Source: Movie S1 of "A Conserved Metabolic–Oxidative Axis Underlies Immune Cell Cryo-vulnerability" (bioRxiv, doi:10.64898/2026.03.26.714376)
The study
The authors freeze and thaw human immune cells, mainly the natural killer line NK92, and test whether the cells' state before freezing, changed by drugs added 48 h earlier, affects survival and function after thawing. Drugs include two antioxidants, 4-OI and liproxstatin-1.

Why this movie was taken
It accompanies an imaging test of how NK92 cells interact with tumor cells in co-culture. The text compares never-frozen cells, frozen-thawed untreated cells and frozen-thawed cells pretreated with antioxidant. The file shows three greyscale panels side by side, apparently transmitted light with no fluorescent marker, each with a printed clock running from 0 to 172 min (87 frames, so about 2 min apart). The panels carry no condition labels, so which treatment is in which panel is not known. The tumor line is not stated for the movie; the related still-image assay used Raji cells. Which cells are NK92 and which are tumor is not marked. No scale bar.

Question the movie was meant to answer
Do NK92 cells contact and stay attached to tumor cells, what happens to each cell over time, and do the three panels differ?

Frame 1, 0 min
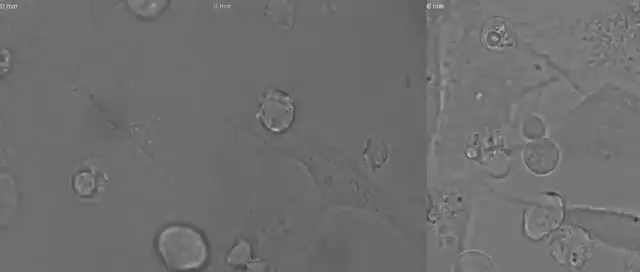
The system is a killer lymphocyte hunting tumor cells. NK92 cells crawl on an actin-driven front, touch a target and, if activating receptors outweigh inhibitory ones, build an immune synapse: adhesion through LFA-1, actin gathering at the contact, then lytic granules of perforin and granzyme moved there and released. The target usually then blebs, shrinks or swells and bursts, and the NK cell lets go. Freezing can damage membranes, mitochondria and cytoskeleton and promote lipid peroxidation, which liproxstatin-1 blocks; 4-OI induces antioxidant genes through NRF2. The movie asks whether such cells still attach and kill.

At the start, rounded cells lie among thin, well-spread cells with long straight edges, most clearly in the third panel. The spread cells are probably adherent tumor cells, which would not fit Raji, a suspension line; the round ones could be NK92 or detached targets. In the third panel, a small smooth sphere already touches a larger round cell with a smooth outline, and a rounded cell abuts a granular one beside a spread cell. Touching alone does not show a synapse. Several cells are coarsely granular or vacuolated, suggesting prior stress or death. In the other two panels, the round cells are mostly apart.

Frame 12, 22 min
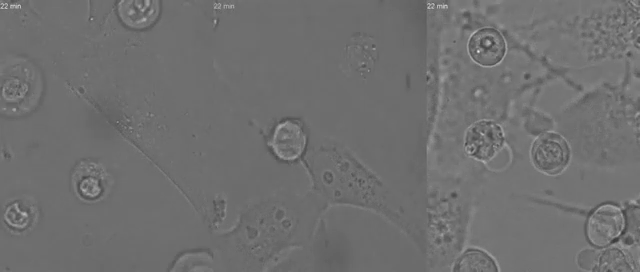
A round cell in the middle panel, probably an NK92 cell, has found a spread, probable tumor cell and stayed with it. It touches the tip of the spread cell's process by 6 min, lays a thin sheet over it at 8, and then sits there from 10 to 22 min, with a ruffled edge and thin strands on the far side. The brief sheet fits actin-driven probing, and the hold fits LFA-1-type adhesion while activating receptors are read out; granule release cannot be seen. A second spread cell lies alongside. Both keep their shape and visible nucleoli, so there is no sign of killing yet.

In the third panel, a long, thick spread cell pulls back out of view, thinning to a trailing strand, and carries the round cell on its end by more than one and a half of that cell's diameters. Retraction after losing an anchor would do this; the round cell need not crawl. The large round cell still touches the small sphere and now shows an inner body. The granular cell keeps its clear bleb, consistent with earlier injury. In the left panel, the large bright cell changes shape and moves out of view, while the smaller granular cells barely move.

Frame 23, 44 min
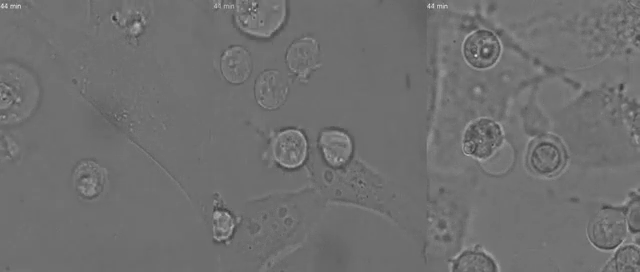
In the middle panel, probable NK92 cells are gathering on one tumor-like cell. A second round cell crawls in, brushes the first at about 36 min, and by 40-44 min has flattened its underside on the spread cell's body. The first stays at the process tip, still changing shape, so its hold now exceeds 30 min. Several more round cells arrive nearby; chemokine cues are possible, but so is chance migration. The spread cell keeps its outline and nucleoli: adhesion without visible killing so far.

In the third panel, a ringed cell's inner body becomes smaller and sharper inside a wider pale rim, while its granular neighbour's bleb enlarges. Both suggest failing volume control or death, with no clear NK attack. The retracting spread cell's trailing strand shortens and breaks off, leaving a spot behind, so its withdrawal continues.

In the left panel, a round cell lying over the spread cell gives way to a bright, ragged clump between 32 and 34 min. The clump stays where the cell was, so collapse fits better than departure. No lasting conjugate is evident there.

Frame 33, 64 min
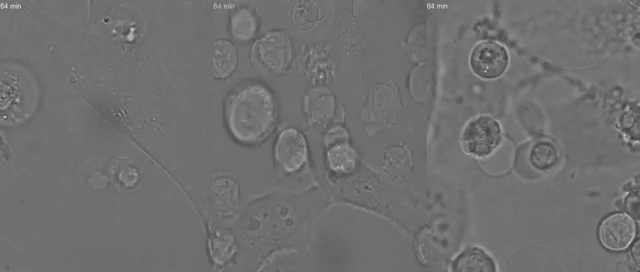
The probable NK92 cells in the middle panel are holding on while still searching. The cell on the tumor-like cell's body keeps its lower end anchored, throws out a broad ruffled front away from the contact by 48 min, stretches by 50, then pulls back and rounds up by 58. Actin-driven protrusion against an adhesive anchor would do this; a settled synapse usually quiets such crawling, so this is probably tethering and probing. It then brightens and looks coarser, perhaps by climbing onto the target, and a dome rises on top of it by 64 min, more likely its own next lobe than another cell. The first cell has held the process tip for over 50 min. More round cells and a larger, vacuolated cell of uncertain type arrive, yet the spread cells keep outlines and nucleoli: still no visible killing.

In the left panel, the isolated granular cell becomes a smaller body beside a pale sphere and shifts position between 62 and 64 min, through bleb release or drift. In the third, the ringed cell's core shrinks further, and a different, oblique process beside a vacuolated round cell looks more beaded. Neither shows an obvious attacker, and round cells there crawl little.

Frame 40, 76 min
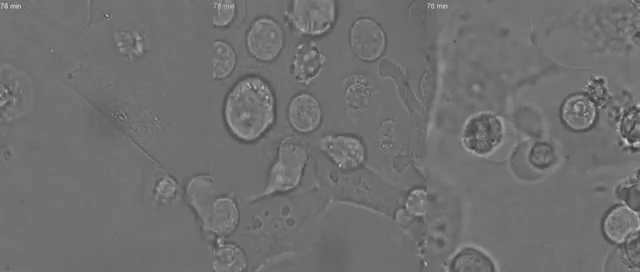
A spread cell at the far side of the middle panel begins to peel away while the probable NK92 cells keep probing. Its thin sheet, barely visible before, draws into a narrow strip with a rounded bulb at its free end between 74 and 78 min, and clear blebs appear near its base, where a third round cell had arrived at about 72. Lost adhesion and blebbing make this a first candidate for killing; mechanical detachment, or blebbing of the round cell itself, could look similar.

The cell at the process tip stays rounded until about 74 min, then stretches onto the upper margin of the second spread cell, with a pointed end by the printed 78 min. Its neighbour stretches, rounds up and stretches again without letting go. Another pale cell settles against the second spread cell by 72. The two central spread cells keep outlines and nucleoli.

In the third panel, the beaded process recoils mostly between 64 and 72 min, carrying the attached vacuolated cell to a knobby clump, while the spread cell it crossed loses its sharp margin. Losing a distal anchor would do this.

In the left panel, the granular cell reaches the spread cell's edge by 66 min with a granular halo again around its core, so death is less certain. An elongated pale cell slides in along the same edge.

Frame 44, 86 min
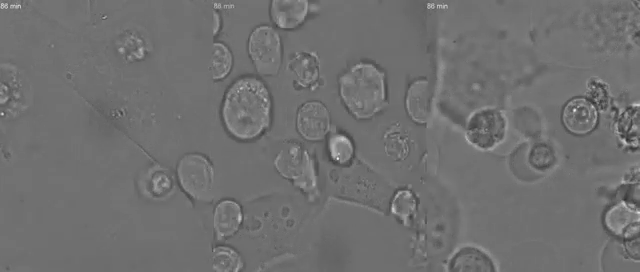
The far-side spread cell in the middle panel finishes peeling away. Its ribbon broadens at 80 min with a bulb at the free end, swings outward by 82 and is out of view by 84, while a string of blebs grows at its base and the attached round cell becomes knobbly. Detachment with blebbing fits death after NK contact, but which cell the blebs belong to is unclear.

The probable NK92 cell tethered to the central tumor-like body pushes out short knobs at 80 min, is compact and bright by 82, extends a blurred lobe toward a neighbouring round cell at 84, and is compact again by 86. Cortical actomyosin contraction could drive this; the brightness probably means it stands taller, and the renewed extension argues against a dead cell. The cell from the process tip pulls in its pointed end, rounds, spreads, and ends with a ragged edge still against the target. The two central spread cells keep outlines and nucleoli.

In the left panel, a pale cell comes fully into view and rounds up with a short tail, suggesting crawling, and nearly reaches the small body.

In the third panel, a broad spread cell starts to draw in, with a dark, taut band linking its edge to the granular cell by 84 min.

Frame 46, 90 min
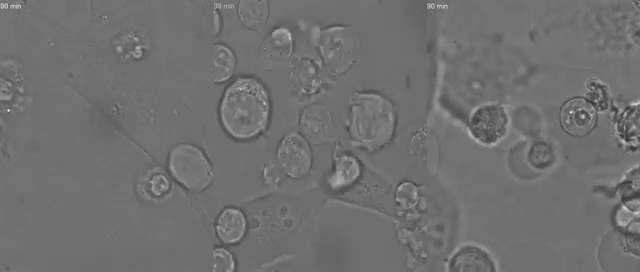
The probable NK92 cell tethered to the tumor-like body in the middle panel comes out of its contraction and probes again. From compact and bright at 86 min, it widens and shows a textured interior by 88, then at 90 sends up a thin spike and spreads a bright fold over its base. Renewed actin-driven protrusion in two places makes early injury less likely. The cell whose ragged edge lay on the tumor-like cell withdraws it, becomes a smooth oval and seems to lift clear, so that contact was probably reversible. A small body now lies beside it, perhaps a shed fragment, perhaps a passing cell. A large ruffled cell moves closer. At the far side, vesicle-like bodies persist under the attached round cell, where the peeling spread cell had its base, so they are probably its remains or that round cell's blebs. The two central spread cells remain intact.

In the left panel, the pale cell loses its tail and reaches the small body's rim, now apparent contact. In the third, the broad spread cell keeps pulling in its margins, with the taut band still running to the granular cell; no active crawler is attached to it.

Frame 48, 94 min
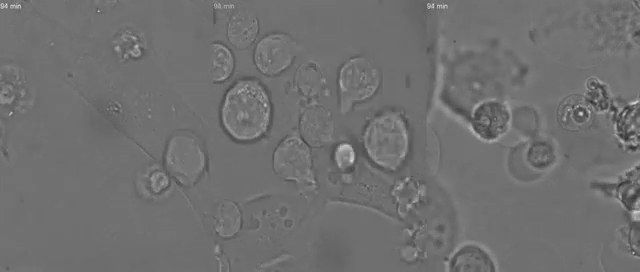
The probable NK92 cells in the middle panel keep making, loosening and remaking contact with the tumor-like cell. The tethered one loses its spike and swings its body outward by 92 min while a narrow, beaded base stays behind, then rounds into a small bright body over that same spot by 94. Actomyosin contraction around a persistent adhesion would do this, and the brightness again probably means added height. Its neighbour, which had seemed to lift clear, bulges out a broad lobe with a point toward the tumor-like cell at 92, and by 94 has drawn it in and rests a ragged edge there. The small body beside it is gone where the lobe formed, so it was probably that cell's own protrusion, not a shed fragment.

At the far side, the attached round cell becomes crumpled and knobbly, through blebbing or early injury. A nearby free cell grows a tail, suggesting crawling. The tumor-like cell still keeps its outline and nucleoli.

The left-panel contact persists. In the third panel, the broad spread cell retracts faster, its upper and outer margins now clearly drawn in and dark, while the round-cell contacts around it hold.

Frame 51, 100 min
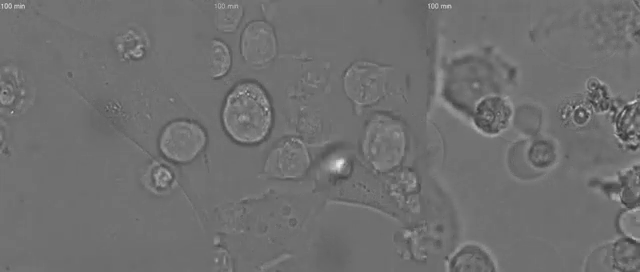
Several round cells in the middle panel are flattening or losing integrity around the tumor-like cells. Two pale cells that touched each other lose their rims between 96 and 100 min, leaving thin granular patches with faint edge lines. A third, which had rested against the second spread cell, flattens over its body at 96, and by 100 that target's upper margin looks frayed. Spreading into thin sheets or membrane rupture could each do this, and pale cells lose contrast near focus. The crumpled far-side cell briefly rounds at 96, then becomes a low, granular patch. The tethered cell pushes a blurred lobe outward at 96 and retracts it by 100 over the same base. Its neighbour sends a stalk toward the target at 98, then settles with a broad flat underside by 100, which fits actin-driven spreading. Both targets keep visible nucleoli.

In the left panel, the pale cell rounds, leaves the small body and moves onto the spread cell. In the third, the broad spread cell contracts further into a dark, thick body. The vacuolated cell carried by the recoil shows a broken, dotted rim at 100, as it did at 72-76 before recovering, so focus or reversible blebbing fits better than membrane failure.

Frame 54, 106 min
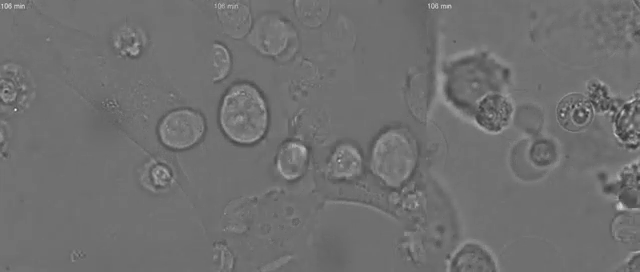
The tethered, probable NK92 cell in the middle panel stops standing tall and spreads onto the tumor-like body. It stays compact and bright through 102 min, dims by 104, and by 106 is a low dome with a broad base and visible granules. Renewed adhesion and actin-driven spreading would do this; the granules cannot be identified as lytic. Its neighbour does the opposite, drawing in its flat underside by 102 and shrinking to a compact, bright-rimmed oval by 106, probably by cortical contraction, so its spreading was brief. The larger cell beside them rounds and ends with a blunt point toward the tumor-like cell, while a pale cell above crawls away trailing a tail. The second spread cell keeps its nucleoli, but its upper margin stays frayed and a flattened, granular cell lies over one end.

In the third panel, the broad spread cell thickens toward a rounded body, still touching the granular cell; contraction or death could each do this. The vacuolated cell regains a smooth rim by 106. A dark spike at the field's edge breaks up. In the left panel, the round cell now stands on the spread cell, clear of the small body.

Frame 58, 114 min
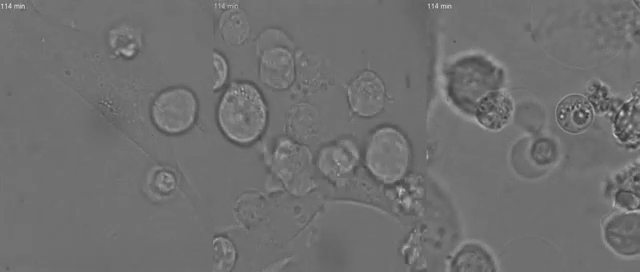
The second spread cell in the middle panel, a probable tumor cell, starts to pull in. From about 110 min a new, sharp margin forms inside its former lower edge, with small remnants left outside it. Early retraction fits. The pale cell that had flattened on its other end regains a round outline and stays on its body. No bursting shows.

The probable NK92 cells around it swap roles again. The neighbour that had contracted pushes out a pale rim from 108 min, and by 114 is a broad, lobed sheet reaching over the target's upper edge, probably by actin-driven spreading. The tethered cell on the other spread cell rounds by 108, lays a lobe onto its target at 110 and gathers itself up at 112; by 114 it is folded into two lobes, still on the same base. The larger cell briefly raises a thin crescent of membrane and ends smooth. A newly visible pale cell above shows short spikes, possibly filopodia or retraction fibers.

In the third panel, the broad spread cell has become a compact, dark, round body about half its width at 80 min, and a round cell moves into view beside the edge clump. In the left panel, the round cell stays on the spread cell, which remains flat.

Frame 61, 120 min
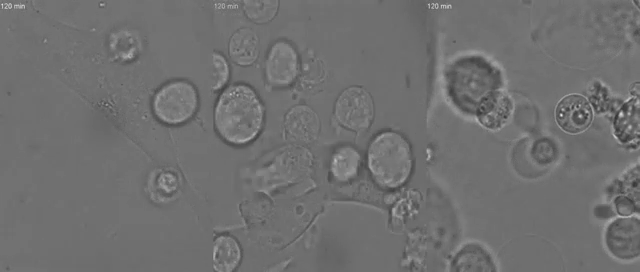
The probable NK92 cells in the middle panel keep moving over the two spread, tumor-like cells. The broad, lobed neighbour pulls itself sideways from 116 min and by 120 is drawn out away from the tethered cell, with streaked folds at its front and a granular rear. Actin-driven crawling fits; injury is less likely. The tethered cell unfolds its two lobes into a tall oval, then rounds over nearly the same base. The spiky pale cell smooths, moves toward the cluster and by 120 pushes a narrow tongue between the tethered and larger cells, probably probing; contact is uncertain. The second spread cell keeps some nucleoli and its drawn-in lower margin, which sharpens without withdrawing further, probably as the body thickens behind it; the round pale cell stays on its body.

One flat granular patch regains a round rim, so the rupture I considered at 100 min is unlikely for that cell.

In the third panel, a double lobe emerges at the field's edge between a large round cell and a small dark sphere on the clump, probably a bleb. The contracted spread cell stays round. The left panel barely changes.

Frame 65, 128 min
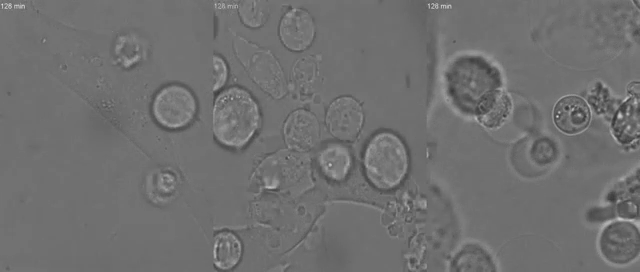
The probable NK92 cells in the middle panel keep sampling each other and the tumor-like cells without settling. The pale cell withdraws its tongue and backs away by 122 min, turns angular with a side spike at 124, sends a broad, thin lobe toward a granular neighbour at 126, then drops back against the cluster by 128. Its tongue was therefore brief probing. The tethered cell stretches, contracts, and folds into a pointed sail by 126 before rounding again over nearly the same base. Its lobed neighbour throws out a long point, then draws it back into a bright fold: a failed advance rather than migration away. Above, a round cell flattens at 126 and becomes a tapered spindle by 128, probably polarizing to crawl.

The second spread cell keeps its drawn-in margin and two nucleoli. The round cell on its body, there since about 96 min, loses its rim and looks ragged at 128, through spreading or injury. The far-side clump loosens into small vesicles, strengthening the case for death there, though whose membrane they came from is unclear.

In the third panel, the lobe at the field's edge lengthens, probably continued blebbing. The left panel barely changes.

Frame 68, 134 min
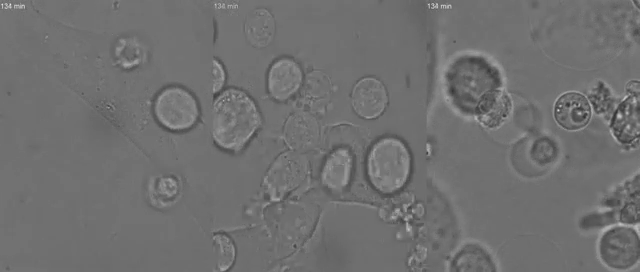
The second spread cell in the middle panel, a probable tumor cell, changes sharply. Its nucleoli, visible at 128 min, are lost from view by 130, and by 132-134 a smooth, fan-shaped outline covers its body with a ragged edge on one side and bright vesicles inside. The round cell that sat there is no longer distinct. Either the target's body is contracting or that cell is spreading over it; the margin is still attached.

A pale, probable NK92 cell at the cluster loses its round rim within one frame, becoming a ragged patch at 130; by 132-134 a thin membrane with an arched edge spans that place against the tethered cell. Actin-driven spreading fits best, but rupture is possible, and the arch could be the tethered cell's own lamella. A second pale cell travels down from above and stays rounded.

The tethered cell becomes angular with a side lobe at 132, then a tall oval over the same base. Its lobed neighbour keeps its bright fold against the changing target through 132, then lowers and spreads by 134. The spindle cell rounds up, so its polarization was brief. Far-side vesicles regroup into a tighter clump. The other panels barely change.

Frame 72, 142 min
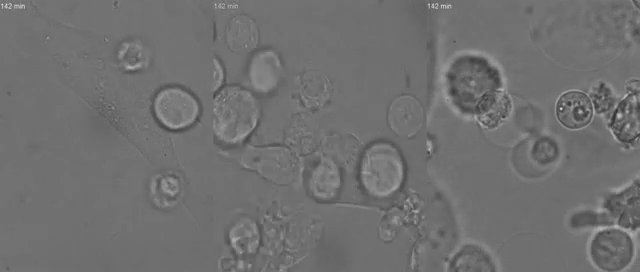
The second spread cell in the middle panel gives way, the clearest candidate for killing so far. Its curved edge still holds at 136 min, but by 138 it has torn or peeled from its neighbour and drawn inward, leaving granular remnants. At 140 a granular lobe and a smooth, round one lie side by side, and by 142 there is a knobby clump. Margin fraying, retraction and loss of visible nucleoli came first, over some 40 min, so this is the end of a gradual decline. Loss of adhesion under cortical tension, then blebbing, fits a death program, possibly triggered by perforin and granzyme; mechanical detachment or stress death could look similar.

The lobed neighbour on that margin contracts at 136, then shifts off and by 142 is drawn into a tapered tail away from the dying cell. Release after killing is possible, but simple loss of footing is too. A round cell at the opposite margin moves in against the clump, perhaps pulled by the recoil.

The tethered cell sits on the other spread cell, whose taut edge survives. The approaching pale cell turns away. The other panels barely change.

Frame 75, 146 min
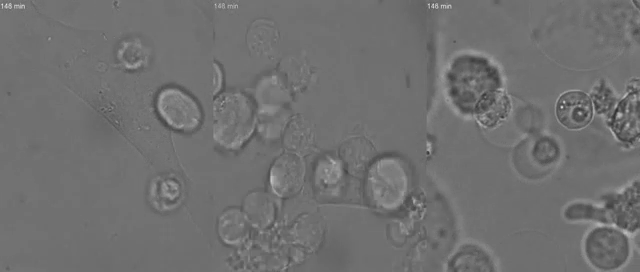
The collapsed, probable tumor cell in the middle panel stays broken down, with smooth rounded bodies around its knobby core by the printed 148 min. Each is about the size of the neighbouring round cells, and one was already a round cell at its margin, so gathering cells explain them at least as well as ballooning blebs. The core does not respread, which favors death over simple detachment.

The lobed neighbour, a probable NK92 cell, pulls in its tail by 144 min and becomes a compact oval, with short strands still running toward the remains at 144-146. So it has not clearly released, as I suggested. The tethered cell throws a thick lobe upward at 146, then retracts it over the same base, on a membrane whose taut edge persists.

Behind it, the thin arched membrane fades, becomes a pointed sheet at 146 and regains a round rim. It is therefore probably the pale cell that flattened at 130, making rupture unlikely. A bright cell above folds into two lobes, probably while crawling.

In the left panel, the round cell on the spread cell steadily elongates, perhaps beginning to polarize; the spread cell under it stays intact. In the third, the contracted spread cell's outline becomes scalloped.

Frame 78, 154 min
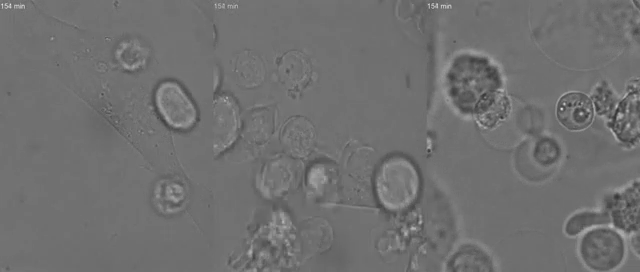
The collapsed, probable tumor cell in the middle panel keeps breaking down. Of the smooth round bodies around its core, the two uppermost give way first: one is no longer distinct at 150 min, and the other crumples by 152 into a taller, brighter granular mass, while a pale sphere beside it persists. Rupturing blebs would do this, though round cells moving off or dying there could look similar. The remains do not respread, which favors death over detachment.

Nearby probable NK92 cells stay active. The lobed neighbour shifts toward the remains at 152 and flattens by 154, weakening any case for release after killing. The tethered cell stays compact until 152, then spreads a low lobe over its base. The pale cell behind it stretches onto the taut-edged membrane and ends as thin, doubled arcs, probably renewed spreading. Two pale cells above touch and part.

In the third panel, the lobe bends but persists beyond 30 min, too long for an ordinary contractile bleb, and the contracted spread cell becomes knobby without respreading, which favors death over reversible rounding. The left panel's elongated cell forms no clear front.

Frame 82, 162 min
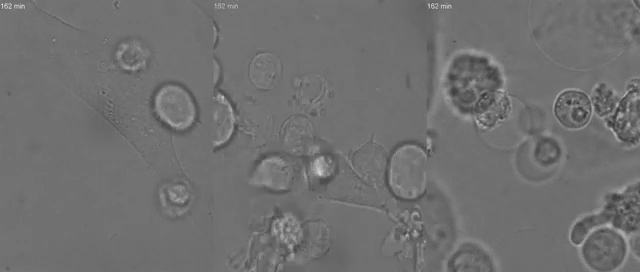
The collapsed, probable tumor cell in the middle panel is condensing: its spread-out granular mass gathers by 158 min and is a compact, knobby ball by 162, with ragged strands below and the pale sphere still alongside. Continued contraction and blebbing during death would do this, and there is still no respreading.

The neighbouring spread cell survives. As the large round cell shifts aside, the taut margin can be followed to the vesicle clump, probably an anchor holding it under tension.

The tethered, probable NK92 cell stays compact and bright on that cell, apparently pushing out a small lobe at 162. The lobed neighbour folds at 160, then contracts into a pointed dome clear of the remains, so its last flattening there was brief. The pale cell behind rounds by 158, then becomes shield-shaped with a spike, probably probing again. Another pale cell flattens into a patch; spreading or rupture could explain it.

The left panel's elongated cell rounds up, weakening the case for polarization. The third panel's lobe narrows but persists.

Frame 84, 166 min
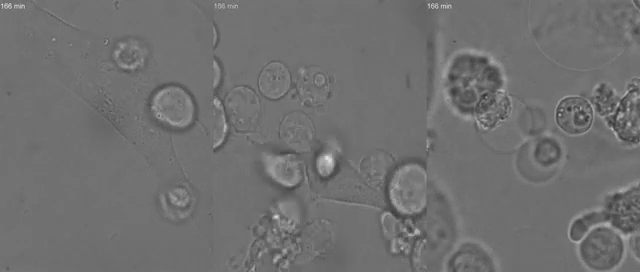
The collapsed, probable tumor cell in the middle panel loosens again, so the condensation I described was temporary. Its compact ball breaks into separated vesicles by 164 min, and a smooth, blurred lobe rises beside them by 166. Membrane separating from failing cortex could produce this large bleb, though a round cell moving over the remains could look similar. There is still no respreading.

The neighbouring spread cell keeps its taut margin, even as the large round cell shifts over its anchored end. The tethered, probable NK92 cell stays tall on it and pushes out a blurred lobe by 166. The lobed neighbour rounds at 164, then extends a pointed lobe away from the spread cell, probably renewed probing. The spiked pale cell becomes ragged and then smoothly round, fitting retraction.

The flattened pale patch regains a complete rim and grows rounder, making rupture unlikely. The other panels barely change, with no new conjugate or killing evident.

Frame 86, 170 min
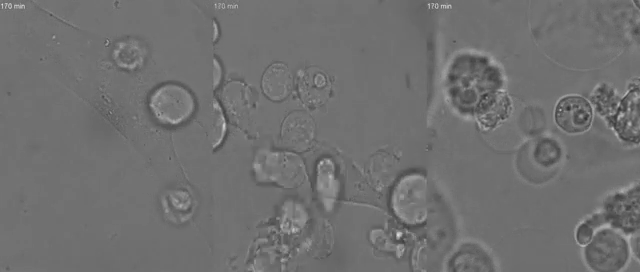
The tethered, probable NK92 cell in the middle panel switches from standing tall to stretching across the surviving spread cell. It draws its lobe round to one side by 168 min, then by 170 is drawn out lengthwise, its tip crossing the taut margin. Actin-driven probing fits, and the margin holds. Its neighbour swings its own lobe further away from that cell, so it still shows no settled synapse.

Around the collapsed, probable tumor cell, the pale sphere shrinks sharply by 168, through rupture or retraction. The smooth lobe becomes a rounded, granular body, so a round cell on the remains is now at least as likely as the clear bleb I favored. At the far side, the large smooth vesicle breaks into smaller bodies, consistent with continuing membrane breakdown.

The pale cell that had regained its rim turns ragged again, so injury remains possible.

In the third panel, the persistent lobe shortens into a bulb on a narrow neck, as tension beads a thin membrane tube. The left panel barely changes.

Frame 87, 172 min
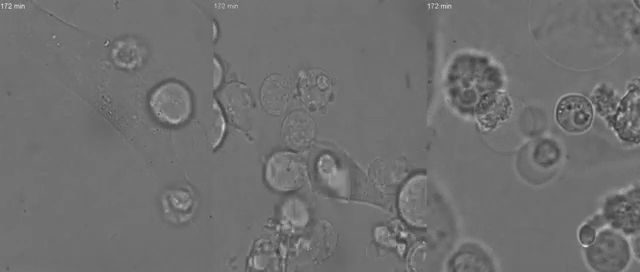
The tethered, probable NK92 cell in the middle panel ends the movie still probing the surviving spread cell. It withdraws the tip that crossed the taut margin, gathers its granular body and swings a blurred lobe sideways within the target's outline, probably by actin-driven protrusion. The target stays spread and intact, so long contact has not visibly killed it. The neighbour retracts its outward lobe and rounds up against the target's edge.

On the collapsed, probable tumor cell, the rounded body becomes smoother, favoring a round cell there over a bleb. The pale body beside it is broad and round again, so its shrinkage at 168 min was probably reversible retraction, not rupture.

In the third panel, the bulb sharpens into a small sphere against its partner, and the contracted spread cell stays round and knobby. In the left panel, the round cell still sits on an intact spread cell. Overall, only the middle panel shows prolonged, active contact, with two spread cells lost; the third loses spread cells without active attackers in view, and the left keeps its spread cell under static contact. No granule release is proven, and without condition labels these differences cannot be tied to treatment.

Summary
NK cells kill by crawling to a target, adhering, reading activating and inhibitory receptors, and releasing perforin and granzyme at a synapse. In the middle panel, a round, probable NK92 cell touched a spread, tumor-like cell's process by 6 min and held it for over an hour. A second landed on that cell's body by 40-44 min and kept nearly the same base to 172 min while it stretched, contracted and spread, more like tethered probing than a settled synapse; that target survived. Two other spread cells there were lost. One at the far side peeled away between 74 and 84 min amid blebs. The adjoining one was touched by a pale cell from about 72 min, which flattened over it at 96; its margin frayed by 100 and pulled in by 112, its nucleoli were lost from view at 130, and it tore loose and became knobby at 138-142, without respreading. In the left panel, a round cell moved onto a spread cell by 98 min and sat there to 172 with little crawling, and the spread cell stayed intact. In the third, round cells stayed together with little crawling, beside granular, probably injured cells, while spread cells retracted: one pulled out of view by about 30 min, and another contracted to a round, dark, knobby body between about 80 and 116 min.

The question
The movie answers partly. Lasting, active attachment shows only in the middle panel, where one probable tumor cell collapses after repeated NK contact and another peels away beside a round cell. Perforin or granzyme attack is plausible, but detachment or stress death remains possible. In other work, the related line NK92-MI often stayed on adherent tumor cells for over an hour, and target death was scored by rounding and lysis (PMC5216932), so the long holds here are not unusual. The panels do differ: the left has few cells, mostly static contact and a surviving target; the third has static contacts, yet spread cells there collapse without a visible active attacker. Rounding of a spread cell is therefore not proof of NK killing in this movie. Each panel is one small field with different cell numbers, cell identities are inferred, and conditions are unlabelled. The movie cannot say whether freezing or antioxidant changed attachment or killing.

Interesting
First, one central spread cell declined over about 40 min and collapsed while its touched neighbour survived. Targets may differ in ligands, or need several hits: sublethal damage from successive T cell contacts can add up to death (PMC8410835). I am confident of the order of events, not the cause. Labelled NK92 cells, a calcium or granzyme reporter and a death dye, with perforin blocked as control, would test it.

Second, the third panel's ringed cell kept a small core inside a wide pale rim from 44 to 172 min, and a cell at the left panel's edge also shows a granular core in a wide rim from 8 min, so this is not special to one panel. It could be a ballooned dying cell, since cells dying by lipid peroxidation round up and form one swelling bleb (PMC8167089), or one cell inside another. I am confident of the persistence, not the cause. Membrane and viability dyes, a lipid peroxidation probe and liproxstatin-1 would separate these.

Third, some pale middle-panel cells flattened into granular patches, then regained round rims (100-120, 130-148 and 162-166 min). Reversible spreading is moderately likely, though pale cells also lose contrast near focus. It could mean that flattening is a poor sign of death. Confocal stacks with LifeAct and a viability dye, with and without actin inhibition, would test it.

